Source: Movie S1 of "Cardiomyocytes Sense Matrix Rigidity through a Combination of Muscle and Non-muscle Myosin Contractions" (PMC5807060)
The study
The authors plate freshly isolated neonatal rat cardiomyocytes on fibronectin-coated PDMS nanopillars or flat PDMS of defined stiffness, and study the forces the cells apply and the signalling involved.

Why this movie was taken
It is an initial observation of a spontaneously contracting cardiomyocyte on pillars; no drug treatment is mentioned. The first frame is bright field with the cell edge drawn in colour (yellow and magenta lines; the difference between them is not explained). The remaining frames show the quantum dot labelled pillars, seen as a regular grid of dots, with displacement vectors calculated from pillar movements overlaid. Green and red marks are visible, but their colour code is not explained. Pillars are 500 nm in diameter, 1 µm centre to centre; the height, and so the stiffness, used here is not stated. Recorded at 10 frames per second; the printed clock is in seconds (0.0 to 1.0 s in the frames supplied). No scale bar is visible in the supplied frames.

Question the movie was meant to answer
Where under the cell are pillars displaced, and how do the displacements change over time as the cell beats?

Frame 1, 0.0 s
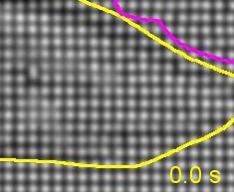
A neonatal rat cardiomyocyte rests on fibronectin-coated PDMS pillars, which serve both as its matrix and as its force gauge. In such cells, integrins bind fibronectin and connect through adaptors such as talin to actin and to the myofibrils. With each spontaneous action potential, calcium enters and triggers further release from the sarcoplasmic reticulum. Calcium binding to troponin lets myosin pull on the thin filaments, so the sarcomeres shorten, and calcium reuptake then relaxes them. Non-muscle myosin can add a slower, steadier tension. Because each pillar bends in proportion to the local load, the experiment can separate resting tension from beating force and show which adhesions carry each.

Here we see only part of the cell: its body spans at least 13 pillar spacings, roughly 13 µm, and narrows to 3–4 µm where it leaves the view, so neither the cell's true tip nor its far end is shown. The taper probably funnels myofibril tension toward that narrowing end. The second outline alongside one flank is unexplained; it could mark a thin lamella or a neighbouring cell.

The pillars under the cell keep a nearly regular lattice, so no large deformation is obvious. This bright-field view has no displacement vectors, however, and deflections much smaller than the spacing could escape the eye. The beat phase and any resting tension therefore remain undetermined.

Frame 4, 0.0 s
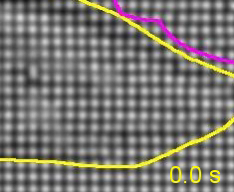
The cardiomyocyte shows no contraction here: pillars beneath its body and narrowing end keep their positions, and the clock still reads 0.0 s. Because no recorded time has passed, this is probably the same bright-field image held on screen, so the stillness cannot be taken as diastole, nor as evidence that the myofibrils are relaxed or that adhesions carry no resting tension. A steady pull would also look motionless, since a pillar under constant load stays bent. Telling a beat from resting tension will need later time points: sarcomere shortening should displace pillars and let them recoil within a fraction of a second, whereas non-muscle myosin tension should persist between beats.

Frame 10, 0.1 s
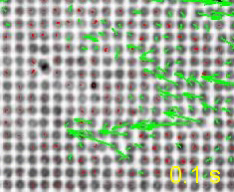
The cardiomyocyte is pulling its narrowing end toward its body: the longest vectors cluster there and along the adjoining flank, and most point inward. Pillars beneath the broad body barely deviate. This fits myofibril tension that balances within the cell and reaches the matrix mainly where fibrils end at peripheral adhesions. Strongly loaded pillars sit beside weakly loaded ones, so force probably passes through discrete integrin–talin–actin sites. The pillars stay close to their lattice positions, so the arrows must be magnified; the short marks, also present outside the cell, may be tracking noise.

Long vectors beyond the second outline make a neighbouring cell, rather than a thin lamella, the likelier reading of that edge.

Because the 0.0 s view had no vectors, their appearance does not show that force rose in 0.1 s. This could be systolic shortening, steady non-muscle myosin tension, or both; recoil in later frames would identify the beating part.

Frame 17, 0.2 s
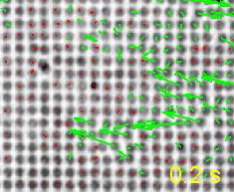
The cardiomyocyte holds its load almost steady over this 0.1 s: the long vectors along its flank and narrowing end keep their places and directions, so the same adhesions stay loaded. Several shorten slightly, some near the cell's edge, while a few others lengthen or hardly change. With no coordinated rise or recoil, there is no clear sign of a twitch starting or ending.

This persistence makes steady tension between beats more likely, probably from non-muscle myosin and passive stretch of the cytoskeleton. A twitch peak remains possible, because force changes little while calcium-activated cross-bridges pull near their maximum.

The smallest marks change from one time point to the next, including outside the cell, which supports tracking noise. Some also switch mark type where displacement is small, as at one pillar by the loaded flank, so the two types may separate displacements at a threshold rather than different kinds of force.

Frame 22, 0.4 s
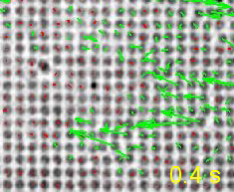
The cardiomyocyte is still holding a nearly constant load, with no coordinated rise or recoil. The strongly loaded pillars along its flank and narrowing end stay displaced in the same directions, and their small changes in length are mixed rather than shared. The same adhesions have now carried this load from 0.1 to 0.4 s.

That duration weakens the idea of a twitch peak. In neonatal rat cardiomyocytes, calcium-driven force usually rises and begins to fall within a few tenths of a second, so a plateau this flat is more likely resting tension between beats. Non-muscle myosin and stretched cytoskeleton could supply it, with integrin–talin–actin links holding firm. A prolonged contraction is not excluded without a recoil to compare.

More weakly displaced pillars switch mark type here, but no neighbouring group of them shows a matching large displacement. This fits small fluctuations across a threshold better than the start of a contraction.

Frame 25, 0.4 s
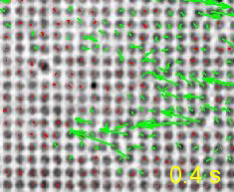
The cardiomyocyte shows no new mechanical behaviour here. Every loaded pillar along its flank and narrowing end keeps the same displacement, and the clock still reads 0.4 s, so this is the same recorded moment held on screen. Even the weakly displaced pillars, which flicker between real time points, are unchanged. The stillness therefore adds nothing to the case for resting tension, and the observed plateau still covers only 0.1 to 0.4 s.

At one measurement every 0.1 s, a twitch could look abrupt. In neonatal rat cardiomyocytes, calcium release and cross-bridge recruitment typically raise force over roughly a tenth to a few tenths of a second, so much of the rise could fall between two successive measurements. If the present load is resting tension, a beat should add displacement on top of it and then return to this level. If it is a sustained contraction, these same pillars should instead recoil toward their lattice positions.

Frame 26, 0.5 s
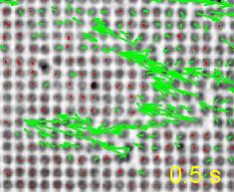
The cardiomyocyte has begun a twitch: within 0.1 s, force jumps along both flanks and at the narrowing end, and the vectors lengthen together, pointing toward the cell body. The pillars themselves now shift visibly, by about 0.3 µm in several rows of the narrowing end, which widens a gap across that end while pillars outside the cell stay put. This is real deflection rather than tracking noise.

Calcium release has probably recruited cross-bridges across many sarcomeres almost at once, and the myofibrils pass that tension to their end adhesions. Many already loaded sites pull harder in roughly the same direction, while some weakly loaded upper-flank pillars now bend strongly. Sarcomeric force therefore seems to add to the resting load at shared adhesions and also to engage others. Pillars under the central body hardly move, as expected if opposing pulls balance there.

This supports reading the 0.1–0.4 s plateau as tension between beats; recoil to that level would confirm it. Whether force has peaked is not yet clear.

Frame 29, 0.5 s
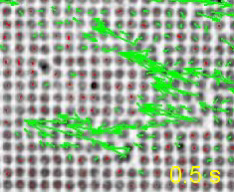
The cardiomyocyte shows no further change in force: every loaded pillar keeps the same displacement and the clock still reads 0.5 s, so this is the same instant of the twitch held on screen. The stillness is therefore not a contraction plateau, and it cannot show whether cross-bridge force is still rising, at its peak or starting to fall.

The held moment does show how the pull is oriented. Along both flanks and at the narrowing end, most long vectors run obliquely or nearly along the cell's length toward the body, rather than straight inward from the nearest edge. That fits myofibrils aligned mainly with the long axis, shortening and pulling on adhesions near their ends; a contractile cortex tightening evenly around the cell would probably pull more perpendicular to the edge. The myofibrils themselves are not visible, so their alignment is inferred.

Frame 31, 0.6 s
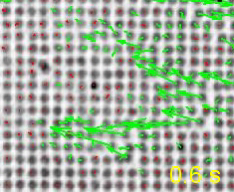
The cardiomyocyte carries much less load in the image labelled 0.6 s: vectors along both flanks and at the narrowing end are shorter together while still pointing toward the body. In several rows of the narrowing end, pillars lie within about 0.2 µm of where they were before the twitch, so these adhesions stayed attached as the pull on them dropped.

Taken at its label, this is early relaxation. The sarcoplasmic reticulum would be taking calcium back up, so that cross-bridges detach and the bent pillars, perhaps helped by titin, re-extend the sarcomeres. One partly loaded image cannot show whether the fall will continue, and the true peak could lie on either side of 0.5 s.

Unloading is uneven. The narrowing end keeps only a small part of its added load, and many upper-flank pillars recruited during the twitch lose most of theirs, while the lower flank keeps roughly half. The long vectors still at the narrowing end are therefore mostly the load it carried before the twitch. Vectors beyond the second outline barely change, which argues against a whole-field shift and fits a separate neighbour.

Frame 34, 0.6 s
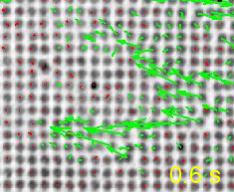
The cardiomyocyte shows no further relaxation here: every loaded pillar keeps its displacement and the clock still reads 0.6 s, so this is the same instant held on screen. The stillness does not mean that recoil has stalled, and it cannot show whether the remaining load is resting tension or cross-bridge force still decaying.

The held moment does raise the question of force balance. Most long vectors along both flanks and at the narrowing end share a component in the same direction, toward the body, and few clearly oppose them. Because a cell's pulls on its surroundings must nearly cancel, the counter-pull probably acts at adhesions on the far side of the cell, outside this view. The quiet pillars under the central body are therefore better read as carrying little net traction, while tension passes through the myofibrils above them. The movie appears to sample one end of the contractile system.

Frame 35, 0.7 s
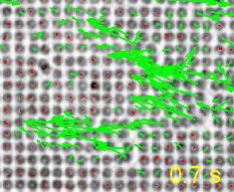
The cardiomyocyte is under its heaviest load so far: at 0.7 s most vectors along both flanks and at the narrowing end are longer than at 0.6 s, and overall longer than at 0.5 s. The pillars confirm a real pull, because those in the narrowing end sit about 0.3–0.5 µm nearer the body than on the plateau and a gap opens beside the upper flank. The central body stays quiet, so tension still reaches the matrix mainly at peripheral adhesions.

The load pattern closely resembles that at 0.5 s, only stronger, as if one twitch were still building. Only the single 0.6 s image stands between them. Taken at its label, force dipped and recovered within 0.2 s, through a second, early calcium release or uneven sarcomere activation; calcium was not imaged, and one sample is thin evidence for such a fast cycle.

The upper flank is strongly loaded, so its adhesions hold. Some pillars at the upper edge of the narrowing end, near the second outline, also change direction, perhaps through contact with the probable neighbour.

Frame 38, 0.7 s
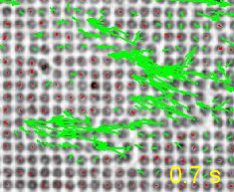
The cardiomyocyte shows no new force change: every loaded pillar keeps its displacement and the clock still reads 0.7 s, so this is the same instant of the strong contraction held on screen. It cannot show whether cross-bridge force is still rising, at its peak or about to fall.

The held moment does show how sharply the load ends near the cell's border. Toward the narrowing end, the outermost strongly loaded pillars of the lower flank lie roughly 1–1.5 µm inside the drawn edge, while those one row farther out, close to or just inside that edge, stay near their lattice positions with only small marks. Myofibrils therefore probably end at adhesions set slightly back from the margin, unless the outline and pillar images are misaligned. Because each pillar bends largely independently, the step fits force entering through individual integrin adhesions. On a continuous gel, the same pull would spread into the surrounding material. The step also argues against a drift of the whole field as the source of the large vectors.

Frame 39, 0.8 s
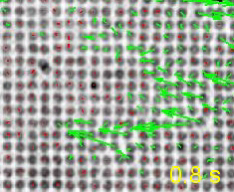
The cardiomyocyte has relaxed almost completely: within 0.1 s most long vectors along both flanks and at the narrowing end shorten or vanish, and the gap beside the upper flank closes as its pillars spring back. Several hundred nanometres of deflection are lost, and the loaded pillars now sit within roughly 0.1–0.2 µm of where they were from 0.1 to 0.4 s. Such a simultaneous fall at many sites fits cross-bridges detaching as calcium is taken back up, better than separate adhesions rupturing.

The upper flank loses most of its load, whereas the lower flank and narrowing end keep long, inward-pointing vectors. Both the amount and the distribution match the plateau before the twitch. This is the recoil that reading needed: the plateau was tension that persists once contraction force is gone, probably held by non-muscle myosin and stretched cytoskeleton, with sarcomeric force added on top. The adhesions evidently survived the pull, because they carry the same load as before.

The pillars at the upper edge of the narrowing end that changed direction at 0.7 s also lose that deflection, tying it to the contraction.

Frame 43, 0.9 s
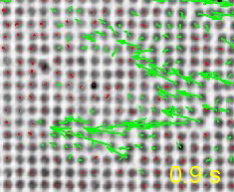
The cardiomyocyte gives no trustworthy new reading here. The image labelled 0.9 s is the one already labelled 0.6 s: every loaded pillar, every vector and even the small tracking-noise marks outside the cell coincide. Separate moments with similar force do not do this; the noise marks differ between 0.1 and 0.2 s although the cell was nearly still. A second contraction cannot be claimed from it, and neither can a rise in flank force since 0.8 s.

What the image does show is one intermediate state, with the narrowing end near its resting load and the lower flank carrying roughly half its twitch load. A beating cardiomyocyte passes through such a state on the way up and on the way down, so the image alone does not say which.

The repeat also weakens the apparent dip between 0.5 and 0.7 s, because that image may not belong at 0.6 s either. Without it, 0.5 and 0.7 s could be parts of one contraction. In other work, cultured neonatal rat cardiomyocytes beat at about 0.3 Hz (PMC5335656) or sarcomeres oscillate mainly near 1 Hz at 37 °C (PMC7687892), so force cycling every 0.2 s would have been unusual.

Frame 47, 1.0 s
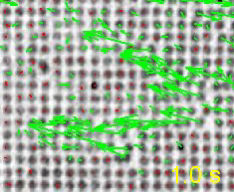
The cardiomyocyte is contracting strongly in this image, which matches none shown before. Compared with the relaxed state at 0.8 s, vectors lengthen along both flanks toward the body, with the lower flank about as heavily loaded as at 0.7 s, and a gap reopens beside the upper flank. The central body stays nearly quiet apart from small, scattered marks.

The load is distributed differently from 0.7 s. In the narrowing end, the rows nearer the upper flank shift about 0.2–0.3 µm from rest, while the largest vectors near its lower edge stay close to their resting length. Different myofibril bundles may therefore be at different stages of activation, or some adhesions may hold a steadier load.

Taken at its label, this is a second contraction only 0.3 s after the strong one at 0.7 s, with rest between. That is very fast; sarcomeres of neonatal rat cardiomyocytes can oscillate at about 7 Hz when warmed to 41 °C (PMC7687892), but no warming is mentioned here. As the 0.9 s image was a repeat, this one too may be out of order, so whether force is rising or falling is undetermined.

Several vectors at the upper edge of the narrowing end turn again, as at 0.7 s, strengthening their link to contraction. Vectors beyond the second outline hold almost steady.

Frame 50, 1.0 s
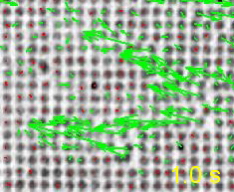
The cardiomyocyte shows no new force change: every loaded pillar keeps its displacement and the clock still reads 1.0 s, so this is the same instant held on screen. It cannot show whether this contraction is growing or fading. The resting load to compare it with is known, because the 0.8 s image returned to the level of the 0.1–0.4 s plateau.

The held moment does bear on the probable neighbour. Several of the steady vectors beyond the second outline appear to point away from this cardiomyocyte's body, roughly opposite to its flank vectors. A thin lamella of this cell would more likely pull its pillars toward the body, so a separate cell drawing on its own adhesions is the better explanation.

In every distinct image up to now, this cell loads its flanks and narrowing end while pillars under its central body stay nearly quiet. That pattern fits myofibril tension reaching the matrix mainly through peripheral adhesions, both at rest and in contraction. The upper flank shows the largest relative change, since it carries little load at rest.

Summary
The cardiomyocyte's myofibrils pull on fibronectin-coated pillars, probably through integrin–talin–actin adhesions, and each pillar bends with the local load. The 0.0 s view has no vectors. From 0.1 to 0.4 s the cell held a nearly constant inward load at its narrowing end and nearby flanks, probably resting tension from non-muscle myosin and stretched cytoskeleton.

At 0.5 s displacements jumped together along both flanks and at the narrowing end, as expected when calcium recruits cross-bridges across many sarcomeres. Load was highest at 0.7 s, with some pillars shifted 0.3–0.5 µm from the plateau, and by 0.8 s it had returned almost to the 0.1–0.4 s level and pattern. The adhesions therefore survived, and the plateau is what remains without contraction. The 1.0 s image is again strongly loaded.

The time order is not fully reliable. The images labelled 0.6, 0.9 and 1.1 s are one and the same, and 1.2 s repeats 0.1 s. The apparent dip at 0.6 s and the 0.9 s rise are therefore not evidence of rapid beating, and the final return at 1.1–1.2 s is not a new measurement.

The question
The movie answers this partly. Location is clear for the part of the cell shown: large displacements lie under the narrowing end and both flanks, mostly pointing toward the body, while pillars beneath the central body barely move. The 0.4 s frame shows this at rest, and 0.7 s shows it under strong contraction, when the upper flank is heavily recruited. Comparing 0.4, 0.7 and 0.8 s shows load added to a resting pattern and then removed. The waveform and rate are not answered: sampling is every 0.1 s, only nine of the twelve vector images are distinct, and their order is in doubt. The true tip and far end are out of view, and unstated pillar stiffness prevents conversion to force.

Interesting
1. The distinct images could form one contraction (0.5, 0.7, then 1.0 and 0.6 s, then rest) or two contractions 0.3 s apart as labelled. I am confident of the repeats; the single-beat order is a guess. Return to the original recording, then image calcium, sarcomere length and pillars together at 100 frames per second or more.

2. The upper flank carries little at rest but is heavily recruited in contraction, while the narrowing end and lower flank carry load in both states; at 1.0 s the lower edge of the narrowing end stays near rest while its upper rows are pulled. Resting and beating forces may therefore be shared unequally among adhesions. Confidence is moderate. Label talin and α-actinin, then inhibit non-muscle myosin with a drug that spares cardiac myosin, and separately block calcium release.

3. Pillars at the upper edge of the narrowing end changed direction at 0.7 and 1.0 s, whereas displacements beyond the second outline stayed nearly steady. Contraction may tug on a neighbour that also keeps its own tension. Confidence is low. Label membranes and N-cadherin, then cut the contact by laser.

